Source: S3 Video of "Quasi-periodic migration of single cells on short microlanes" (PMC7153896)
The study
The authors confine single MDA-MB-231 human breast cancer cells to stripe-shaped, fibronectin-coated microlanes surrounded by a cell-repellent PEG-coated surface. They film the cells, track their nuclei, and compare their movement on lanes of different length and end shape with a computer model.

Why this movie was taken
It is the example cell for a longer lane (length 170 µm, width 20 µm); lanes in the study range from 70 to 270 µm. The cells are untreated apart from the nuclear stain. Grey is phase contrast; blue is the nucleus, stained with Hoechst. The black outline with rounded ends appears to mark the lane; this is inferred from its shape and size, as the paper does not describe it. Single panel, 300 frames. Images in these experiments were taken every 10 min unless noted otherwise; the paper describes 36 h recordings, which does not match 300 frames at 10 min, so the total duration is unsure. No clock or scale bar is visible in the two frames checked.

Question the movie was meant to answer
How do the position, shape and movement of a single cell on a lane of this length change over time, in the middle and at the ends?

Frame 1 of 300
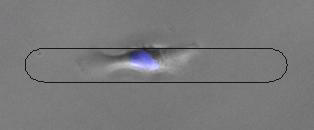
A single MDA-MB-231 cell, a motile, mesenchymal-like breast cancer line, is attached to a fibronectin lane where integrins can grip, surrounded by PEG that offers almost no adhesion. In such cells, Rac- and Arp2/3-driven actin polymerisation pushes out a flat lamellipodium, new adhesions anchor it, and Rho-dependent myosin contraction draws the nucleus forward and peels off the rear. The lane reduces the choice of direction to two, so protrusions at opposite ends compete. The experiment asks how long one front stays dominant along the middle, and what happens when it reaches a tip and runs out of fibronectin: stalling, loss of polarity, perhaps reversal.

Here the cell is already adherent and stretched along the lane, spanning roughly 80 µm, nearly half its length, so neither end of the cell touches a tip. The Hoechst-stained nucleus sits slightly to one side of the lane's midpoint, in the thick cell body. Toward the nearer tip, the cytoplasm narrows to a neck and then fans into a thin, low-contrast sheet, probably a lamellipodium. The opposite side is broader near the nucleus and tapers to a point at the lane's edge, either a trailing tail or a competing protrusion. One frame cannot settle the direction of travel.

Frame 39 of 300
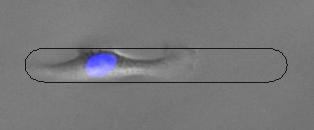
The cell has run to the nearer tip and reversed, which settles the open question from frame 1: the fan was the leading lamellipodium and the pointed side the tail. At first the front crept forward while the nucleus barely moved, so the cell stretched. By frame 14 the tail had pulled in by roughly 45 µm and the nucleus had jumped about 35 µm, consistent with myosin tension overcoming the rear adhesions.

By frame 20 the cell filled the rounded tip and the nucleus stalled, staying there through frame 26. With no fibronectin beyond, the front cannot anchor further, so its dominance probably fades. The blunt former tail, already lengthening slightly, then became a broad sheet and the new front: repolarisation without rounding up or turning the body. Rac-driven actin assembly has probably switched ends.

The nucleus has since moved back about 20 µm. The old front narrows to a tail still reaching near the tip, and the cell, now about 100 µm long, is probably under tension again.

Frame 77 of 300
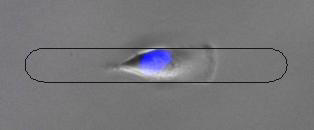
The cell has reversed twice, first in mid-lane and then at the same tip as before, so a tip is not needed to flip its polarity. It initially kept heading for the far tip: by frame 52 the nucleus had advanced about 45 µm, but the tail stayed anchored, stretching the cell to roughly 125 µm. At frame 53 a small fan opened on the tail process while the front was still advancing. It spread to nearly the lane's width by frames 55–57 as the front stalled some 25–30 µm short of the tip and narrowed to a point, and the nucleus turned back. Only then, by frame 58, did the old front snap free and recoil about 45 µm. The rear therefore re-polarised before the front lost its grip, which favours renewed actin assembly at the tail, probably Rac-driven, over failure of the front's adhesions as the first step.

The cell then refilled the original tip by frame 64, trailing a thin tether with a small knob. While the nucleus stalled, that knob opened into a fan by frame 71, a protrusion growing at the former rear. The tip-side adhesions released from about frame 73, and the new front quickened from 1–2 to about 6 µm per frame as it also widened. By frame 77 the nucleus had sprung about 55 µm behind a broad lamellipodium, leaving the cell short, at about 70 µm, with one dominant front.

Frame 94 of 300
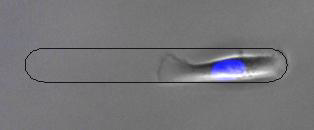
The cell has crossed the lane, reached the far tip for the first time and begun to reverse there. With a single dominant front, the run was smooth: lamellipodium and nucleus each advanced about 40 µm by frame 83 instead of the cell stretching. The tail then let go abruptly, pulling in by about 40 µm between frames 80 and 83 and shortening the cell to roughly 55 µm.

By frame 85 the lamellipodium filled the rounded tip, perhaps slightly overhanging the PEG, and the nucleus slowed to a stall near frame 88. The rear meanwhile re-extended as a thin process whose small knob opened into a full-width fan by frame 94. A similar knob at frame 80 was simply retracted, so rear protrusions probably mature only when the front stops advancing and no longer outcompetes them for Rac activity or membrane.

The nucleus has drifted back about 10 µm while the old front still holds the tip, so tension is probably building again. Reversal at both tips points to the loss of fibronectin as the trigger.

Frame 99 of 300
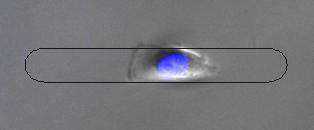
The cell has completed its reversal at the far tip: the former front let go and became the rear, and the former rear now leads. Retraction began by frame 95, when the old front lost its hold on the rounded tip. It pulled in by about 45 µm by frame 99, spread over five frames at roughly 10 µm each rather than in the two larger steps seen near frame 83, so its adhesions probably peeled off progressively under myosin tension.

The nucleus moved fastest around frames 95–98, travelling about 35 µm overall. It also became slightly rounder as the cell shortened from about 90 to 60 µm, consistent with relief of the stretch. Meanwhile the lamellipodium widened from a fan on a neck to a sheet spanning the lane, advancing steadily at about 4 µm per frame. That it did not speed up as the rear released suggests its pace is set mainly by local actin assembly and adhesion.

The new rear has gone from pointed to ragged, either retraction remnants or small ruffles; neither is yet a competing front.

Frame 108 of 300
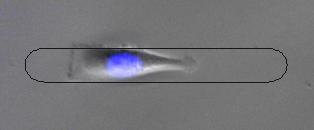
The cell is running back toward the original tip behind a stable lamellipodium, but its rear has stopped following, so the cell is stretching again. Until about frame 102 the rear kept shortening, drawing in by some 15 µm and rounding off. That favours retraction remnants for the ragged edge in frame 99. The rear then held its place, probably on renewed integrin adhesions, and was drawn into a narrow tail. The cell lengthened from about 50 to over 80 µm, and the nucleus became slightly longer and more aligned with the lane, consistent with tension.

The lamellipodium kept its pace of about 4 µm per frame through both the slack and the stretched phase, which supports local control of its speed. It is now about 30 µm from the tip, while the nucleus lags increasingly behind it.

From frame 105 the tail end opened into a small fan, extending backward a few micrometres. Rear protrusion can therefore start while the front still advances; whether it matures is unsettled.

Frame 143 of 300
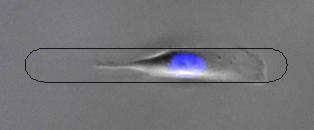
The cell has reversed at the original tip for the third time and is nearing the far one, so the tips again turn it without rounding up. The rear fan left unsettled at frame 108 had shrunk to a knob on a thin tether by frame 114, while the old front was still advancing. It reopened at frames 115–116, just before that front filled the tip near frame 117, but widened lastingly only afterwards. A stalled front is therefore not needed to start a rear protrusion, though it may help one mature.

The new front then stretched the cell to roughly 125 µm. By frame 131 the old front had collapsed into a point with inward-curving edges, as expected when myosin tension pulls between the last adhesions. It briefly re-spread as a small knob near the tip around frame 134, then narrowed again. The rear let go mostly after frame 137, retracting about 30 µm as the nucleus moved about as far.

The lamellipodium advanced only 1–2 µm per frame while stretched, then about 2.5 as the rear released and it spanned the lane. This weakens my earlier view that its pace is set only locally: tension, or its initially narrow width, probably slows it.

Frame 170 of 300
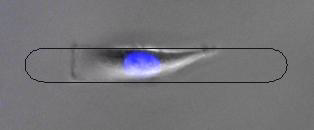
The cell has reached the far tip, reversed there for the second time, and is running back toward the original tip. By frame 147 the lamellipodium filled the rounded end, but the nucleus kept drifting tipward until about frame 157. The rear tether's small knob had opened into a fan by then, again after the dominant front ran out of fibronectin.

The new front spread to nearly the lane's width while the old one held the tip, stretching the cell to about 125 µm by frame 164. The old front narrowed into a band with inward-curving edges, then snapped free at frame 166, recoiling about 30 µm in one frame into a rounded end. This rear drew in a little more, then stopped near frame 167, probably on renewed adhesions, and was pulled into a pointed tail by frame 170. The nucleus travelled about 45 µm over this release and became rounder, consistent with relaxed myosin tension.

The front advanced about 2 µm per frame before release and about 3.5 after, and kept that faster pace in frames 168–170 although the rear was holding again. It was similarly fast in frames 143–147, with the cell long and its rear sliding. Neither length nor an anchored rear alone therefore explains the slow phase; a narrower protrusion, or a stronger hold by the old front at the tip, could.

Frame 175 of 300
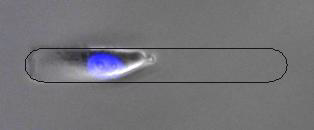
The cell is closing on the original tip with a steady, full-width lamellipodium, and its tail has just snapped free. The front advanced about 5 µm per frame and is now within roughly 5 µm of the rounded end. The nucleus kept nearly the same pace, moving about 23 µm overall, so the cell body was being carried forward before the rear let go.

The tail crept in slightly until frame 172, then held through frame 174 while it was drawn into a thin tether at the lane's edge, stretching the cell to about 110 µm. By the next frame it had recoiled about 35 µm into a small knob, as expected if its last few adhesions failed together under tension. The nucleus moved no farther in that step than in the one before, about 5 µm, so the tether probably carried little load.

The front did not slow while the tail was anchored, as in the last frames before. The width of the lamellipodium, or how strongly the rear is attached, probably matters more than whether it is attached.

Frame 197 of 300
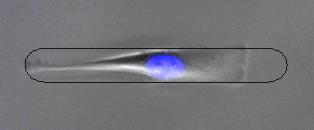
The cell has reversed at the original tip for the fourth time and is running toward the far one, stretched to about 140 µm, its longest so far. The recoiled tail knob had opened into a small fan by frame 179, once the old front filled the tip, again linking rear protrusion to a stalled front. The nucleus kept drifting tipward until about frame 182, so the new front formed before the cell body turned back.

The lamellipodium spanned the lane by frame 186 and advanced steadily at about 4 µm per frame, although a broad band still anchored the rear. This argues further against tension as its main brake, leaving protrusion width as the better explanation.

By frame 193 the nucleus had narrowed under probable stretch. It then jumped about 30 µm and regained width by frame 197, while the band collapsed into a thin tether still reaching the tip. Most rear adhesions probably failed first, freeing the body before complete detachment.

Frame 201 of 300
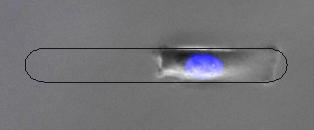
The cell has finally freed its tail and is closing on the far tip behind a full-width lamellipodium. After stretching to nearly 150 µm by frame 198, it lost the tether's last grip on the original tip. By the next frame the tail had recoiled almost 70 µm, the largest snap so far, as expected if a few remaining adhesions failed together and the stretched membrane and cortex sprang back.

The lamellipodium advanced about 5 µm per frame before, during and after the snap, strong evidence that the thin tether was not braking it. The nucleus moved about 7 µm per frame both before and during recoil, then slowed to the front's pace, so the main pull on the body had probably come earlier, when the broad band failed.

The rear then crept in another 15 µm or so, changing from a point to a blunt, lane-wide edge. One corner moved slightly backward in the last step, perhaps cortical relaxation or a small ruffle. The front is still about 7 µm short of the tip, with no reversal yet.

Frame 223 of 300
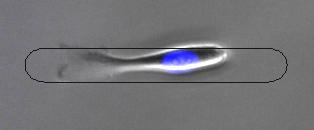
The cell has reversed at the far tip for the third time and is running back behind a lane-wide lamellipodium. Its front filled the rounded end by frame 205, while the blunt rear narrowed to a knobbed process, possibly anchored by the corner seen in frame 201. The knob opened into a fan by frame 208 while the nucleus was still drifting tipward, so a new front again formed before the body turned.

The fan extended about 2.5 µm per frame while narrow and 3.5–4 once it spanned the lane, supporting protrusion width as a speed limit. The old front still held the tip, narrowing and stretching the cell to about 145 µm by frame 222.

That hold failed within one frame, by frame 223, and the rear pulled in about 35 µm without clearly slowing or speeding the lamellipodium. The nucleus, which had been moving only about 2 µm per frame, moved about 8 in that step, as expected if the broad hold had been restraining it. The rear is now a smooth, thick, rounded end, not a tether, suggesting its adhesions released more completely under myosin tension. The front is about 20 µm from the original tip.

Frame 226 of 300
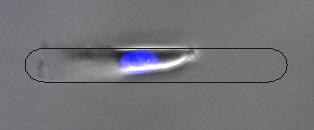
The cell body is being pulled forward into the lamellipodium, now about 10 µm from the original tip, and the nucleus made much of this move before the tail let go. The front kept to about 4 µm per frame, while the nucleus advanced about 27 µm in all, fastest around frame 225. The narrow neck ahead of it has merged into the broad front, as if its cortex shortened and cytoplasm flowed forward.

The rounded rear did not stay free. By frame 224 it had put out a small, thin fan, extending backward a few micrometres, and by frame 225 this had been drawn into a pointed tail that held while the nucleus moved. This corrects my frame 223 reading of a more complete release: the rear could still protrude and probably re-adhere. The tail then recoiled about 20 µm into a small, ragged knob. The nucleus did not speed up, so myosin pulling ahead of it, rather than tail recoil, probably drives it.

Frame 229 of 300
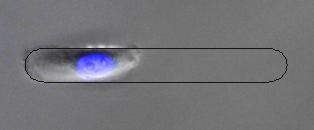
The cell has reached the original tip for the fifth time and is gathering itself there, with no reversal yet. The lamellipodium kept to about 5 µm per frame, filled the rounded end by frame 228, then stopped, as at every earlier arrival when fibronectin ran out.

The rear, no longer strongly anchored, slid forward about 17 and 15 µm in two steps, then only about 5. The nucleus followed at roughly 11, 10 and 8 µm per frame, still moving tipward after the front had stalled. The cell shortened from about 105 to 75 µm, probably through continued myosin contraction and relaxing cortical tension, and the nucleus widened slightly across the lane.

The rear knob became a point, then a broader, ragged edge by frame 229. The bright halo along the body's rear has also faded, suggesting that this part is flattening. The edge could be early ruffling before a new fan or a retraction remnant; it has not yet extended backward.

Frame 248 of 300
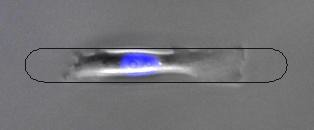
The cell has reversed at the original tip for the fifth time and is running toward the far one, with its front now about 28 µm short. The ragged rear of frame 229 first narrowed to a frayed point and drew in a few micrometres, so it was more likely a retraction remnant than an early fan. By frame 235 a small fan had opened there on a thin process, while the nucleus was still drifting tipward, about 13 µm in all.

That fan spread to a nearly lane-wide lamellipodium by frame 239. It advanced 5–6 µm per frame while the old front held the tip, then about 4.5 after release, more evidence that rear anchorage is not the brake.

The old front narrowed, its edges curving inward under probable myosin tension, and let go in one step at frame 244, pulling in about 15 µm and broadening into a ragged edge. It then hardly moved for four frames, and its ragged, two-pronged edge suggests several adhesions are still resisting. The nucleus did not jump with this release but gradually sped up to about 6 µm per frame as the neck's body-side part merged into the front, while the cell stayed near 115 µm long.

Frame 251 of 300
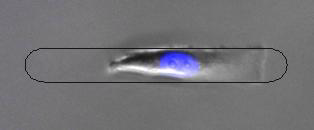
The cell is pulling its body into the lamellipodium as the last rear adhesions fail one after another. By frame 249 one prong of the rear had drawn in about 15 µm while the other, at the opposite lane edge, held. By frame 250 that second prong had let go, while a faint patch reached back a few micrometres beside the first, either a brief protrusion or a retraction remnant. By frame 251 everything had gathered into one narrow, slightly ragged point. This supports the several resisting adhesions proposed at frame 248.

The nucleus sped up from about 7 to 10 µm per frame, roughly twice the front's pace, as the neck ahead of it merged into the broad sheet. The steady gain probably reflects myosin pulling against weakening rear resistance, though pull and release overlap too closely to separate here.

The lamellipodium kept to about 4–5 µm per frame and is roughly 14 µm from the far tip. The cell has shortened to about 100 µm, with no competing front established.

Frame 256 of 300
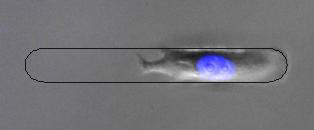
The cell has reached the far tip for the fourth time and is drawing its body into it, with no reversal yet. The lamellipodium filled the rounded end by about frame 254, then stopped as fibronectin ran out. The nucleus moved about 23 µm in all, at an uneven 4–7 µm per frame and then only about 2 in the last step. The speed-up seen at frame 251 therefore did not last, but the nucleus again kept drifting tipward after the front stalled.

The rear slid in by about 17 µm until frame 253, then held almost still while the body moved on. It was drawn into a neck with inward-curving edges, ending in thin, spread prongs. This shape suggests myosin tension pulling against a few surviving or renewed adhesions. By frame 256 the end is a small fork, possibly the start of a new fan, but it has not extended backward, so it could equally be a retraction remnant. The cell stayed near 97 µm long.

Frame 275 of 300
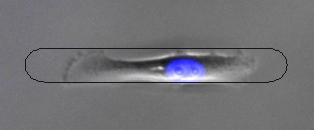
The cell has reversed at the far tip for the fourth time and is running back, with its front now about 25 µm from the original tip. The rear fork of frame 256 was a remnant: it drew in about 12 µm by frame 259. A one-sided fan then grew there by frame 262, while the nucleus was still edging tipward, so the new front again preceded the body's turn.

The fan spread across most of the lane and advanced about 3–4.5 µm per frame, whether or not the old front held the tip. That front narrowed after frame 265 and let go by frame 272, pulling into a point about 14 µm short of the tip. By frame 275 this end was a broad, thin, ragged sheet, probably re-spreading and possibly a competing protrusion, though not extending backward overall. The cell stays near 125 µm long, so tension probably persists.

The two nucleoli kept their order and a bright perinuclear structure stayed on the same side of the nucleus, going from behind to ahead of it: polarity switched without the body turning around.

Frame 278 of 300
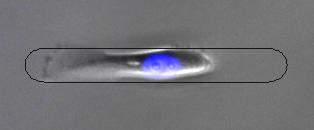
The cell has lost its rear sheet and is drawing its body forward behind a steady front, now about 12 µm from the original tip. The ragged sheet left open at frame 275 edged in only about 2 µm by frame 276. It then collapsed within one frame into a narrow, thick point with a bright phase halo, and slid in about 12 and 14 µm in the last two steps. If it was a competing protrusion, it did not mature while the front was still advancing.

The nucleus sped up with this release, from about 3 to 5 to 7 µm per frame. The thin tethers that snapped earlier barely affected it, so this broad sheet probably carried more load. Myosin shortening the neck ahead of the nucleus could also contribute, since that neck is becoming less indented.

The lamellipodium advanced roughly 3–5 µm per frame and did not surge as the rear let go. The cell has shortened from about 125 to 110 µm, probably easing some tension.

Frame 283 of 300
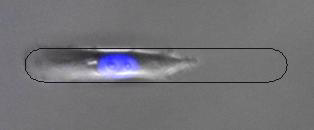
The cell has reached the original tip for the sixth time and is drawing its body in behind a stalled front, with no reversal yet. The lamellipodium advanced only about 2–3 µm per frame at first, then filled the rounded end by about frame 281, where fibronectin runs out.

The rear briefly interrupted its retraction: by frame 279 the thick point had reached back about 3 µm, and the nucleus slowed from about 7 to 4 µm per frame, as if renewed adhesion resisted it. The rear then drew in again, lost its bright halo and flattened into a thin, ragged sheet. By frame 283 it had been pulled into a frayed point, holding position in the last step.

The nucleus meanwhile regained about 7 µm per frame, even as front and rear stood still, and the cell stayed near 110–115 µm long. Internal pulling by myosin, with the neck ahead of the nucleus merging into the front, therefore explains this movement better than rear release. Whether the thin rear becomes a new fan is still open.

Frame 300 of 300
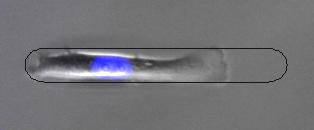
The cell has reversed at the original tip for the sixth time, so the movie ends with it running toward the far one. A fan opened at the rear by frame 286, reaching back about 5 µm, but collapsed by frame 289. The rear pulled in about 20 µm while the nucleus still moved tipward, so contraction probably overwhelmed the fan's new adhesions. The old front had already stalled, so a stall favours a rear protrusion but does not guarantee that it matures, as my earlier notes implied.

A second fan was present by frame 291, and this one persisted. It widened from a small knob to the full lane and sped up from roughly 3 to 4 µm per frame, again consistent with width limiting its pace. The nucleus has moved back about 12 µm, while the old front still reaches the tip but is narrowing at one side. The cell is about 130 µm long, so tension is probably rising.

The nucleoli kept their order: polarity switched without the body turning.

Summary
This MDA-MB-231 cell is a two-ended migration system. Integrin-gripped fibronectin supports a lamellipodium at either end, probably built by Rac-driven actin assembly, while myosin contraction probably pulls the nucleus along and peels off the rear; no marker here reports Rac, actin or myosin. From frame 1 the cell ran to the nearer tip, reversed (frames 20–39), turned back once in mid-lane (about frames 53–58), then reversed again at the original tip (64–77). From frame 85 it shuttled tip to tip, making ten tip reversals in all: six at the original end and four at the far end. Nuclear turning points at opposite tips lay about 23–36 frames apart, or 4–6 h if frames are 10 min apart, the interval on the clock of the paper's 120 µm lane movie.

Each tip reversal followed a similar order. The front filled the tip and stalled, a fan grew at the rear, the cell stretched, and the old front narrowed and released, often in a one-frame snap. The nucleus often drifted tipward until the new fan was established. Length varied from about 50 to 150 µm. The movie ends mid-reversal, with the old front still attached.

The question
In mid-lane the cell usually kept one dominant, often lane-wide front advancing about 3–7 µm per frame, while the nucleus moved unevenly and the tail stretched and released (frames 83, 108, 201, 251). At the ends the front stopped, the cell often shortened, and polarity switched without rounding up or a visible turn of the body (85–99, 205–223, 281–300). The movie answers this clearly for this one cell. It answers only partly for lanes of this length, because it shows one cell and its timing is not marked. The mid-lane reversal (53–58) shows that a tip is not required.

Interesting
1. Rear fans start before the old front lets go, and usually mature once it stalls. In mid-lane the tail fan opened at frame 53, was broad by 55–57, and only then did the old front snap back. Knobs or fans shrank while the front advanced (80, 108–114) but usually grew after it stalled. The ends may compete for Rac activity, or through membrane tension, which limits secondary fronts in neutrophils (PMC4900667). Confidence is high for the order, moderate for the stall: one fan failed despite it (286–289), and two opened just before it (53, 115–116). Test with a Rac biosensor, or local photoactivation of Rac at the rear.

2. Front speed is often insensitive to tail release. The lamellipodium did not surge when the tail recoiled almost 70 µm (198–201), and it kept its pace with the rear holding (168–174, 235–243). Narrow fans were often slower, so protrusion width may matter more. Confidence is moderate for the first, low for the second, since earlier runs (73, 138, 166) sped up around release while the fan was also widening. Test by laser-cutting tails and varying lane width.

3. The nucleus can advance between stationary ends. It did so at about 7 µm per frame by frame 283, suggesting internal pulling. A broad hold can also restrain it: it sped up from about 2 to 8 µm when the old front let go at frame 223. Confidence in the movement is fairly high, in myosin as the cause low. Test with blebbistatin or disruption of LINC-complex links between nucleus and cytoskeleton.

